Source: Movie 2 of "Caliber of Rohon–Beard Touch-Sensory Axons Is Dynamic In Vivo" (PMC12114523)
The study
The authors measure axon caliber (cross-sectional diameter) in Rohon-Beard neurons of living zebrafish embryos. These touch-sensing neurons have their origin in the spinal cord and send branched peripheral axons into the skin. The authors combine sparse membrane labelling with super-resolution microscopy.

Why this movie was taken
It belongs to the time-lapse part of the study, on untreated embryos. Isl1[ss]:Gal4, UAS:dsRed embryos were injected with a UAS:egfp-caax plasmid so that few neurons carry EGFP-CAAX, which marks the plasma membrane. A single grey panel is shown, with signal dark on a white background. The view is the proximal part of one peripheral arbor in the tail, including the branch points nearest the cell body. The embryo was anaesthetised, held in agarose at about 28°C, and imaged on a ZEISS LSM 980 with Airyscan processing. Frames are 5 min apart; the clock, in hours post fertilisation (hpf), runs from 28.970 to 30.220. Scale bar 5 µm. The sample can drift in the field.

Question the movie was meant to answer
Over about an hour, do the width and shape of the axon segments stay the same or change, and if they change, where and how?

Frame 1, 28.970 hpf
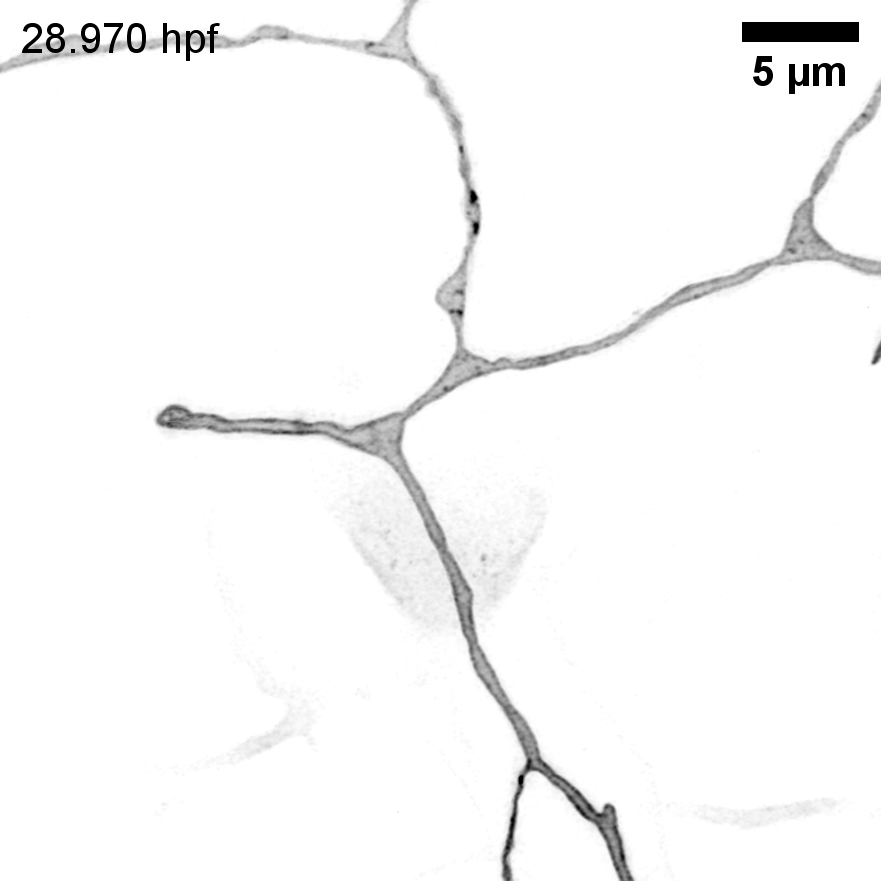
This is the proximal arbor of a Rohon-Beard neuron, whose peripheral axon leaves the spinal cord and branches in the skin to sense touch. EGFP-CAAX is lipid-anchored in the plasma membrane, so in thicker segments the two sides of the axon resolve as separate lines and the distance between them reports caliber. Caliber matters because wider axons generally conduct faster and hold more cytoskeleton and cargo. It is set by microtubules, neurofilaments, the actin-spectrin cortex, membrane tension and passing organelles. Neurofilaments set caliber through their expression and phosphorylation, whereas organelle distribution and activity let one axon's diameter fluctuate (PMC6131297), so cargo, cortex and tension are the likelier causes of change within minutes. The movie asks whether each segment's width is fixed or fluctuates.

At about 29 hpf, caliber is already uneven within this one cell. Most segments are roughly half a micron wide, while branch points spread into triangular webs, probably where membrane and cytoskeleton from three branches meet. The branch rising from the central junction is irregular, with a one-sided swelling and dense puncta that may be membrane-rich organelles in transit. The segment running the other way is smoother, then forks into a very thin daughter and a thicker one carrying a short spur. One process ends in a rounded, looped knob, either a true tip or the axon turning out of the focal plane. A single frame cannot say which features are stable. The faint wedge behind the arbor is probably an out-of-focus labelled cell.

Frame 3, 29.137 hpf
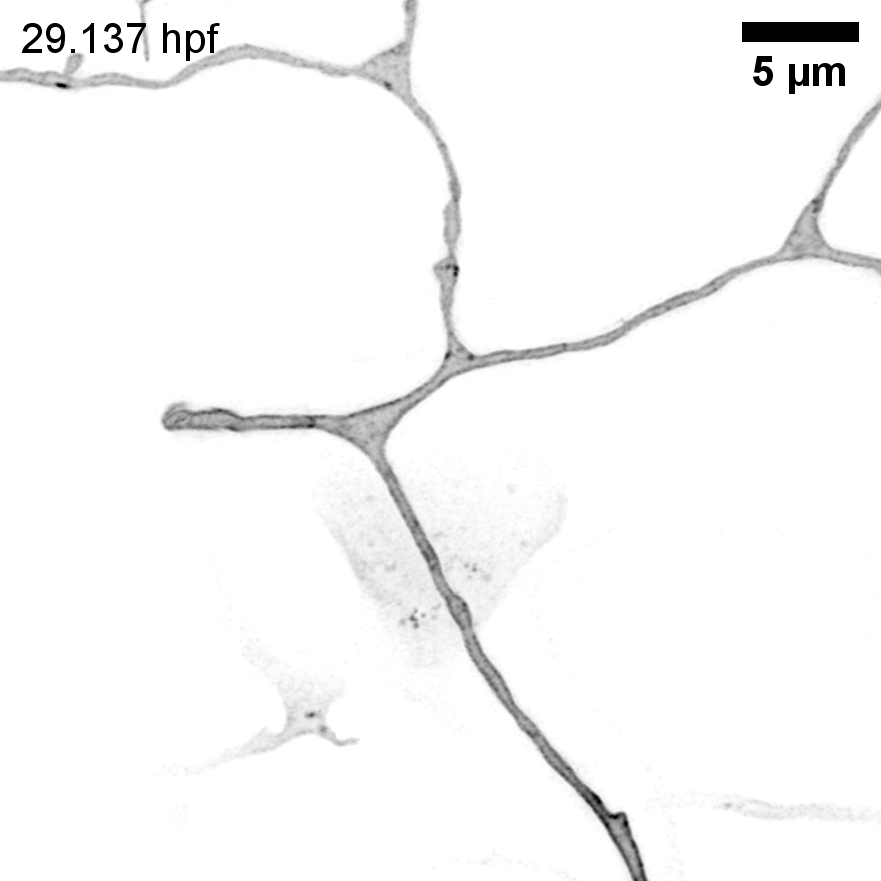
The axon is pruning and reshaping itself while its overall branching plan holds. The very thin daughter at the distal fork is gone by 29.053 hpf, leaving only a corner on the thicker branch, and by 29.137 hpf that corner has nearly straightened. About 5 µm of visible branch therefore disappeared within five minutes. Retraction is the likely cause, since a branch that had merely left focus would go on bending its parent. The straightening suggests the lost branch had been pulling on it.

Caliber also fluctuates within surviving segments. On the rising branch, two large dense puncta 6–7 µm from the central junction are gone by 29.053 hpf, yet the widening around them stays at about 0.6–0.8 µm, so it does not need that cargo to persist. The larger one-sided swelling nearer the junction remains over 1 µm wide and still holds puncta; by 29.137 hpf it is shorter and sits about 1 µm farther out, so it has probably shifted along the axon. The smoother segment briefly carries small side bumps, then a rounded swelling about 8 µm below the lower junction, where it was already slightly wide at the start. Moving organelles or local actin remodelling could produce either; a membrane marker cannot separate them. Branch-point webs persist but change shape, so they are deformable rather than fixed.

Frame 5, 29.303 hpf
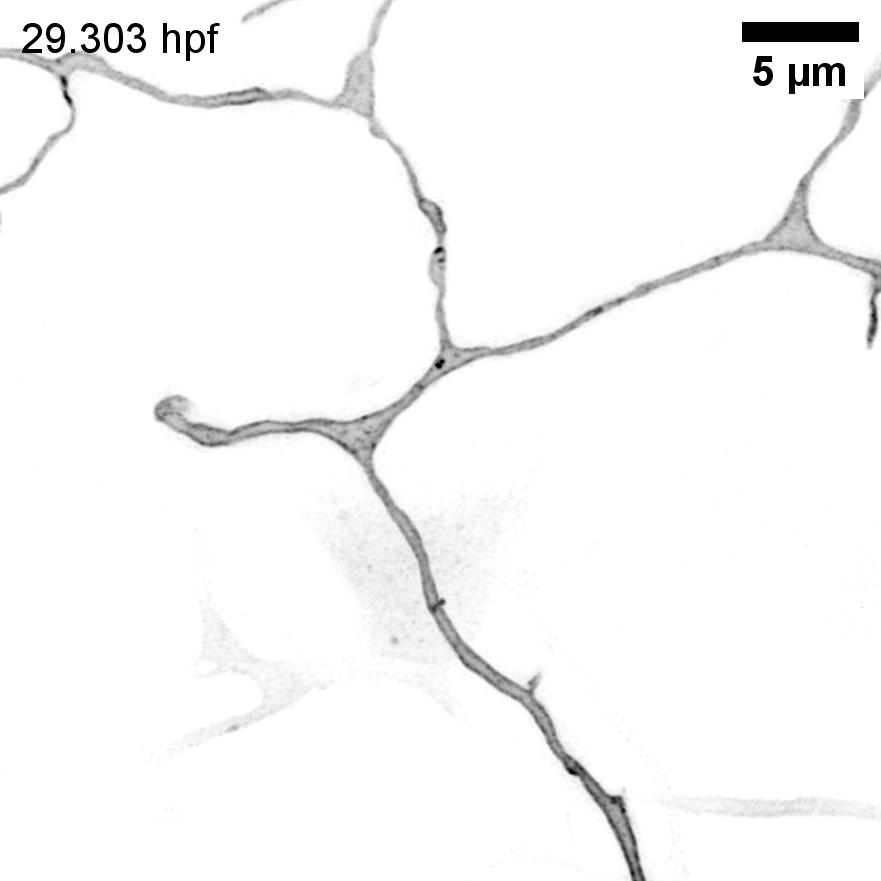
The axon is now putting out new side protrusions, so growth accompanies the pruning seen earlier. On the uppermost branch, a stub at 29.137 hpf is replaced by 29.220 hpf by a thin, beaded branch about 6 µm long that leaves the opposite side of the same stretch, and this has bent and runs out of view by 29.303 hpf. The new branch is therefore probably not the stub grown longer. Outgrowth above 1 µm/min is likely, although a process swinging into focus could also contribute.

The rounded swelling on the long segment below the central junctions stays at nearly the same site, condenses to a dense spot, then carries a short spur. A second spur appears farther along, about 2 µm short of where the distal fork was lost and on the other side of the axon. The first sequence favours local actin remodelling, probably making filopodia, over a passing organelle at that site. The same segment has become slightly wavier, suggesting reduced tension or movement of the surrounding skin.

On the rising branch, the swelling with puncta rounds up to just over 1 µm wide at 29.220 hpf, then narrows to about 0.7–0.8 µm, while the second bulge persists. Dense puncta now also sit in the junction at its base. They may have travelled there, but five-minute sampling cannot track them. Main branch points endure.

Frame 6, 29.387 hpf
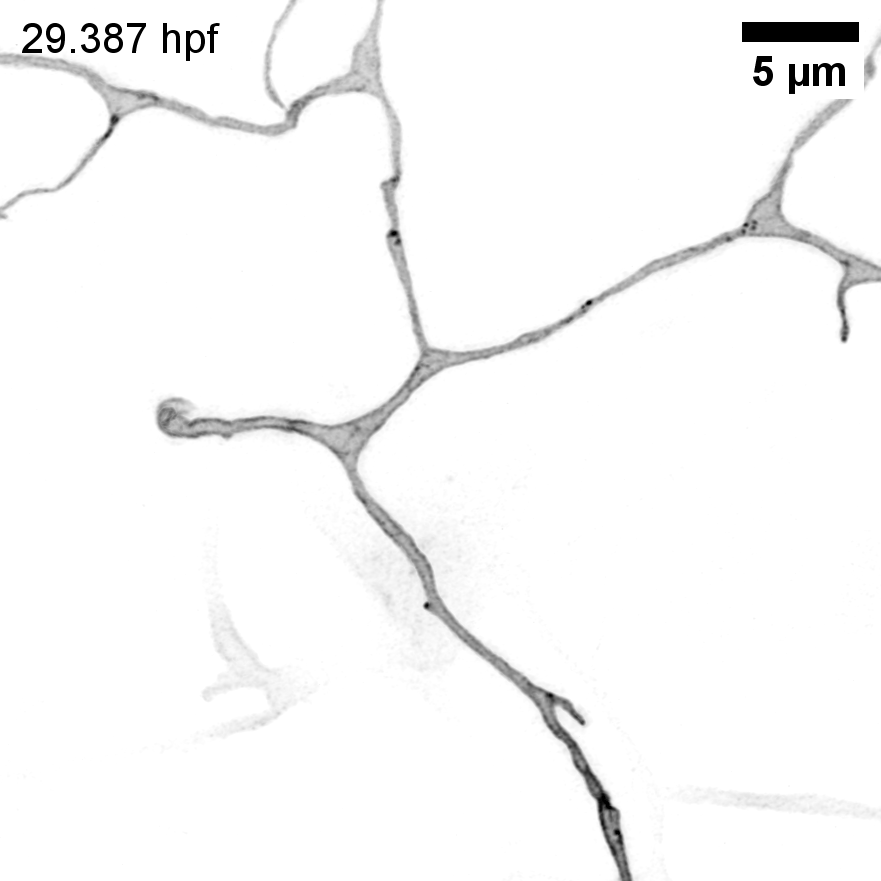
The axon is evening out some segments while one of its spurs matures into a small branch. On the rising branch, the two bulges seen five minutes ago have shrunk to a small step and a slight widening holding dense puncta, and the stretch down to the central junction is now smooth and gently tapered. That junction has lost its puncta but kept its web, so the web does not depend on resident cargo. Those puncta probably moved on, though where they went cannot be traced.

On the long lower segment, the farther spur has lengthened from under 1 µm to about 2 µm and thickened, while the nearer one is reduced to a dense dot. Selective extension fits actin-driven protrusion, perhaps with microtubules entering the survivor.

The uppermost branch has a new sharp kink where a thin process meets it. The process may be pulling there, or the axon may be buckling, since the branch points on either side have moved closer by over 1 µm, probably with the skin.

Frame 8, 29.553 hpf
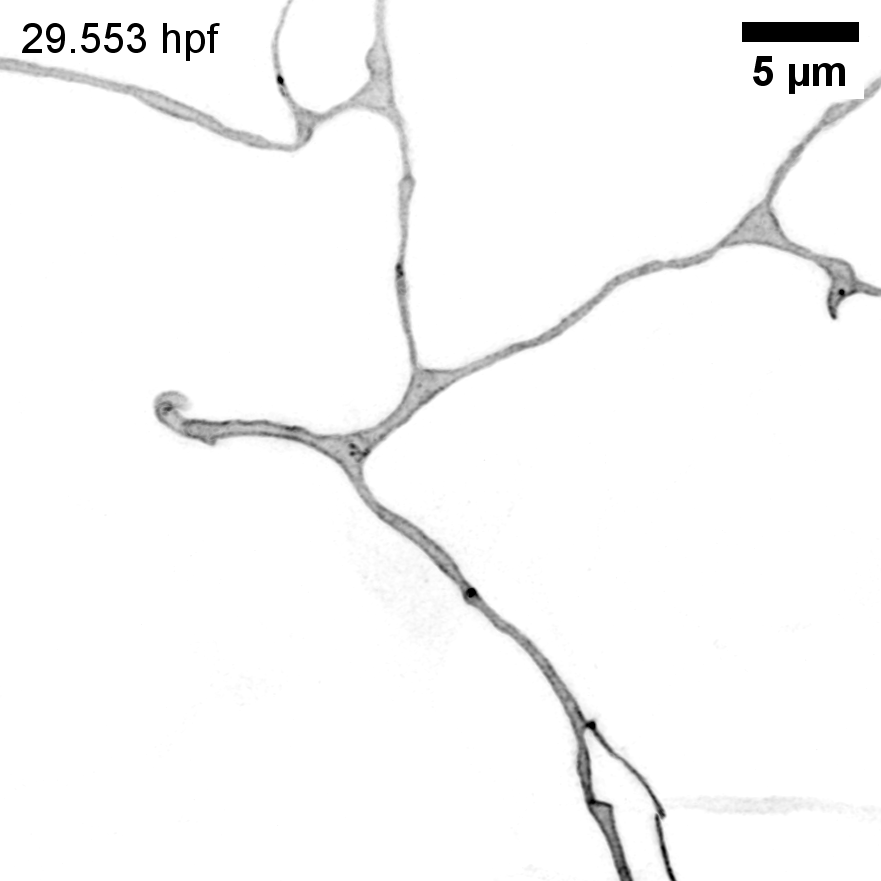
The axon is extending one side branch while dismantling another, and branch-point webs change along with them. On the long lower segment, the surviving spur thins and reaches about 5 µm by 29.470 hpf, then about 8 µm before it leaves view at 29.553 hpf. It carries dense swellings, perhaps membrane cargo. Its base also lies about 1 µm farther along the parent than at 29.387 hpf, so the attachment may slide. The small jogs in it and its parent may be movement during scanning.

On the uppermost branch, the thin daughter that appeared around 29.220 hpf is gone by 29.470 hpf, probably retracted, although a speck remains at the edge of view where it had crossed. Its triangular web slims to a spindle and the parent straightens. A small web opens at the neighbouring kink by 29.553 hpf, some 10 min after a thin process first met the axon there. A branch may therefore help hold a web open, by tension or shared cytoskeleton, but its presence alone does not make one.

Another spur, on the far branch, shortens from about 2.6 µm to a stubby hook. Puncta leave the web nearest it and others appear in the lower central junction, so cargo probably pauses there. The dense dot beyond that junction stays put, unlike moving cargo.

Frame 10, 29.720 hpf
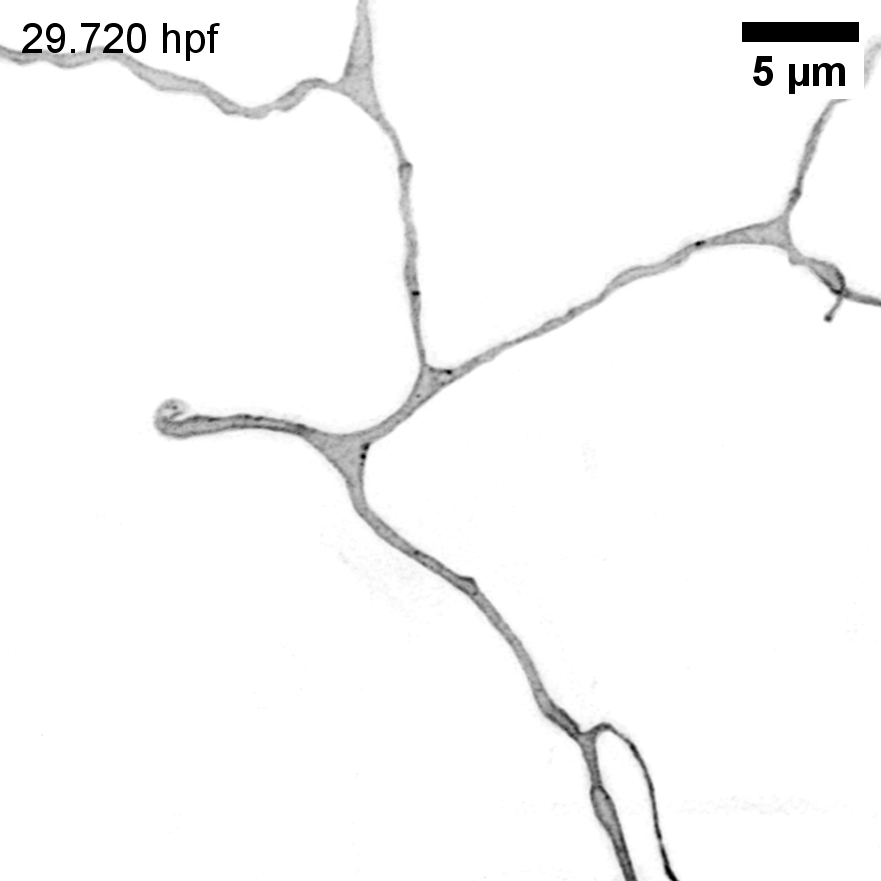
The axon is building a new branch point while losing another. The side branch on the long lower segment is still attached, and by 29.720 hpf its pinched, dense base has opened into a small web, long after the branch itself formed. The parent now bends sharply there, as if the daughter carries tension. Beyond it, the parent narrows to a neck, then swells.

On the uppermost branch, the thin process at the kink disappears by 29.637 hpf, probably retracted. Its web shrinks away, leaving a wavy, seemingly slack parent.

The long-lived dense dot on the lower segment dims but is still at its site, about 8 µm below the lower junction, at 29.637 hpf; by 29.720 hpf that site is a low shoulder. A separate dense spot about 3.5 µm nearer the junction is seen only at 29.637 hpf. Both are present together, so the new spot need not be the old dot on the move. A lingering membrane fold or protrusion remnant, or a paused organelle that shed part of its load, could each explain the fixed site.

The far web has stretched toward the central junctions, and the segment joining them is now unevenly wide. Caliber is still changing along surviving segments.

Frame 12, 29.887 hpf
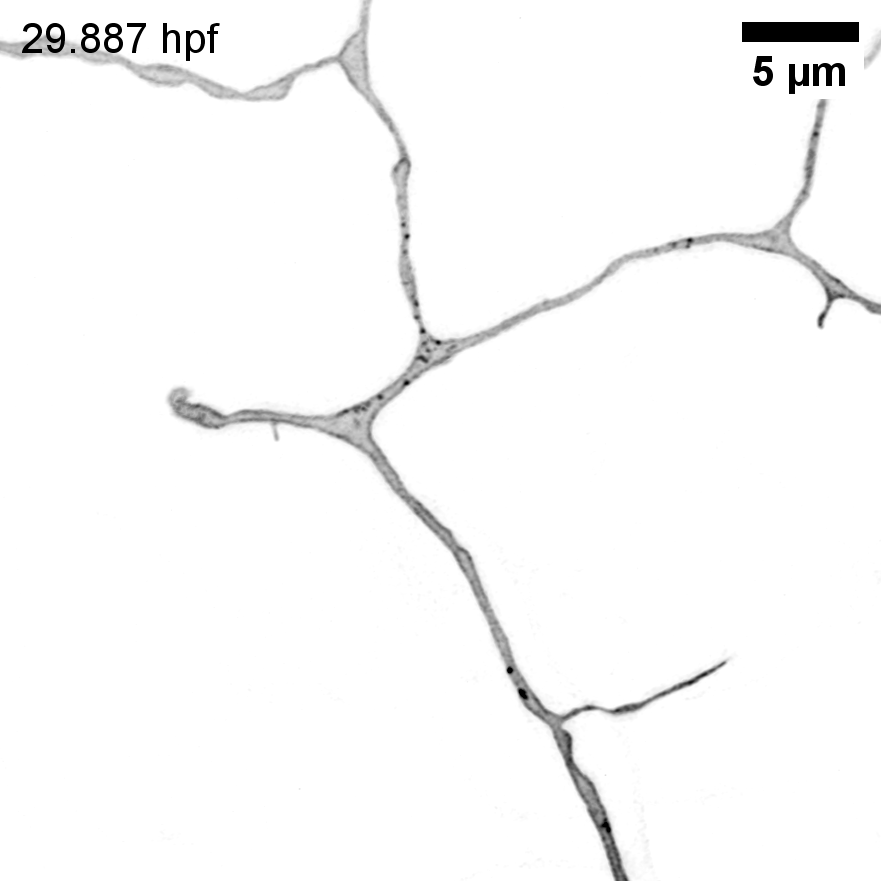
The axon is pulling back and re-extending its newest side branch, as if testing different routes through the skin. On the long lower segment, the branch that had left view is a stub of about 1.5 µm with a blunt, dense tip at 29.803 hpf, so over 6 µm of visible length went within five minutes. By 29.887 hpf it reaches about 7.5 µm in a new direction, implying outgrowth above 1 µm/min. Rohon-Beard peripheral axons average about 41 µm/h, or 0.7 µm/min, and their side branches start as actin-rich filopodia (PMC3121664), so this looks more like filopodial protrusion than steady axon advance. Part of the process being out of focus at 29.803 hpf remains possible.

The web at its base is larger beside the stub and smaller beside the regrown branch, so web size does not simply follow the length of the branch; local membrane and cytoskeleton probably matter too.

Puncta cluster at the upper central junction, then by 29.887 hpf spread through it, the rising branch and the link to the lower junction, probably as cargo traffic. Two larger ones appear just before the side branch. Meanwhile, the segment toward the far web becomes smoother, and the looped process's swelling lengthens behind a smaller hook.

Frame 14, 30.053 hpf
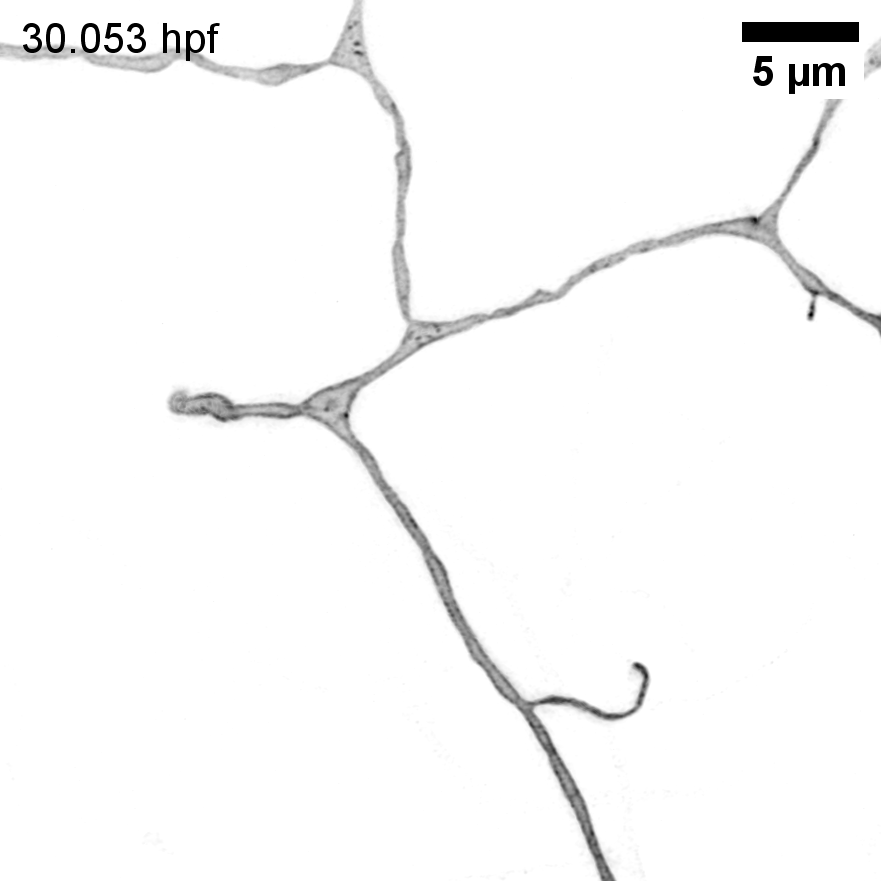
The axon is smoothing its lower segment while its newest side branch stops advancing and turns. By 29.970 hpf the two large puncta before that branch are gone, and the swelling beyond it, about 1 µm wide for much of the movie so far, is down to about 0.7 µm. Dense puncta now lie in the lower junction and along the first 5 µm below it, where the axon is mildly swollen, so some cargo may have moved back that way. By 30.053 hpf the parent is nearly straight and fairly even in width, keeping a slight bulge about 8 µm below the junction. Departing cargo may have relieved some bulging, perhaps with tension drawing the axon straight; neither is reported here.

The branch bends sharply about 3 µm from its base, then becomes a rounded hook about 6.5 µm long. Its tip may be retracting and regrowing along another path, or the same shaft may be swinging; doubled outlines elsewhere at 29.970 hpf are embryo movement during scanning.

Puncta clear from the rising branch as others appear in the web at its far end, consistent with transport, though individual puncta cannot be followed. That branch then shows alternating spindles and necks, and the segment toward the far web, smooth earlier, gains a neck and an angular bump. Caliber therefore evens out in one segment while becoming irregular in others.

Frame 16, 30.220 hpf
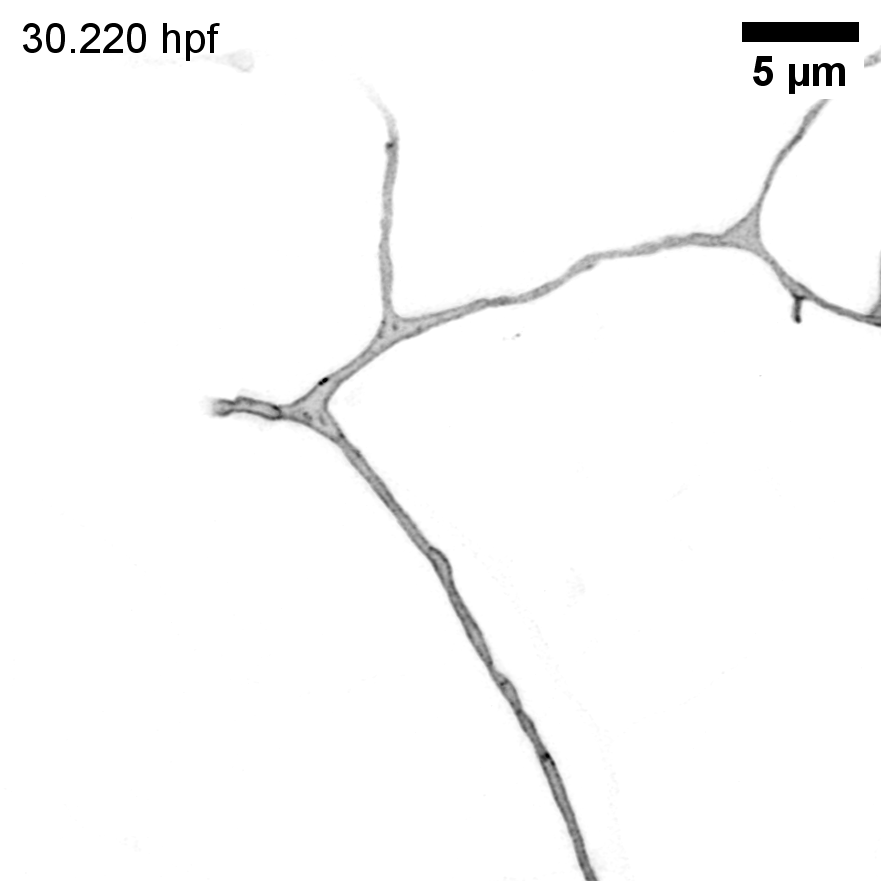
The axon dismantles its newest side branch while the main branching plan stays in place. The hooked process about 6.5 µm long is down to roughly 3.5 µm by 30.137 hpf and gone by 30.220 hpf. Its parent stays sharp throughout, so retraction at about 0.7 µm/min is more likely than loss of focus.

The parent remains about as even in width as at 30.053 hpf. Its stepped bulge, about 0.7 µm wide and 8 µm below the lower junction, marks a site that was already slightly swollen. A swelling near the side branch's base is present by 30.137 hpf, before the branch is gone, and is narrower and bordered by a neck at 30.220 hpf, so it is not simply membrane reabsorbed from the branch. A dense spot lies about 3 µm beyond. Meanwhile, the segment toward the far web loses its angular bump, and the rising branch loses most of its spindles. Caliber therefore remodels locally within 5–10 minutes. Dense puncta on the link between central junctions now lie nearer the lower one, perhaps slow or paused cargo.

The uppermost web and the looped process's tip fade into blur, so they probably left focus rather than retracted.

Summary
A Rohon-Beard peripheral axon holds a branching plan in the skin while its membrane-bound cross-section and fine side branches remodel. Over 75 min, its two central junctions and the far web persist as deformable triangular webs. The uppermost web also lasts until it probably leaves focus near the end.

Thin branches turn over quickly. A distal daughter vanishes between 28.970 and 29.053 hpf, and another on the uppermost branch appears around 29.220 and is gone by 29.470. On the long lower segment, a spur seen at 29.303 reaches about 8 µm by 29.553, is a stub at 29.803, regrows to about 7.5 µm by 29.887, and is lost by 30.220. In other work on these neurons, F-actin fills the filopodia that start side branches (PMC3121664), and microtubule entry is thought to stabilise survivors (PMC9596160); neither is labelled here.

Surviving segments swell, narrow and smooth within 5–10 min. Dense puncta sometimes accompany swellings, but a widening on the rising branch outlasts its puncta, so organelles are probably only one cause, alongside cortex, membrane tension or skin movement.

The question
Segment width and shape change, locally and often reversibly, while the main branch points remain. Typical width changes little: segment medians stay near 0.4 µm (rising branch and segment toward the far web) and 0.5–0.6 µm (lower segment), with variation of about 0.1 µm that is close to the resolution limit. On the rising branch, a one-sided swelling over 1 µm wide until 29.220 hpf narrows to about 0.5 µm by 29.470 as it seems to shift up to 2 µm along the axon. A second swelling, 0.6–0.8 µm wide, shifts outward from about 6 to 8–9 µm from the junction and fades by 30.220. The lower segment keeps returning to a bulge, spur or dense dot about 8 µm below its junction, while a 1 µm swelling near its far end is lost by 29.970, leaving it more even. The segment toward the far web changes less, but still gains and loses a neck.

The movie answers clearly that shape changes, and where. It answers only partly how: it shows one cell, 5-min sampling can miss moving swellings, and tilt or rotation of a flattened axon could mimic width changes. Causes remain untested.

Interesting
1. One site on the lower segment seems to regrow its branch after near-complete retraction (29.803–29.887 hpf), and by then it lies within about 1 µm of the fork lost at the start, on the opposite side. A retained actin or microtubule patch could mark it. Moderately sure, since partial defocus is possible. Test with faster z-stacks and F-actin and EB3 reporters.

2. Dense puncta gather in central-junction webs at 29.303, 29.553, 29.803 and 29.887 hpf, then disperse. Junctions may be where cargo pauses and is sorted between branches; Rab5 vesicles do accumulate at branch points of these neurons (PMC9596160). Confident about the clustering, unsure of its identity. Image tagged endosomes, lysosomes or mitochondria with EGFP-CAAX every few seconds.

3. The upper central junction and far web stay about 15.4–16.2 µm apart although both shift in the field, whereas its distance to the uppermost web falls from about 14 to 12 µm by 29.303 hpf and then varies by about 1 µm. Some segments may be anchored to skin more firmly than others. Low confidence, because depth changes alter projected length. Label keratinocyte borders and measure in 3D, or cut a segment by laser and measure recoil.

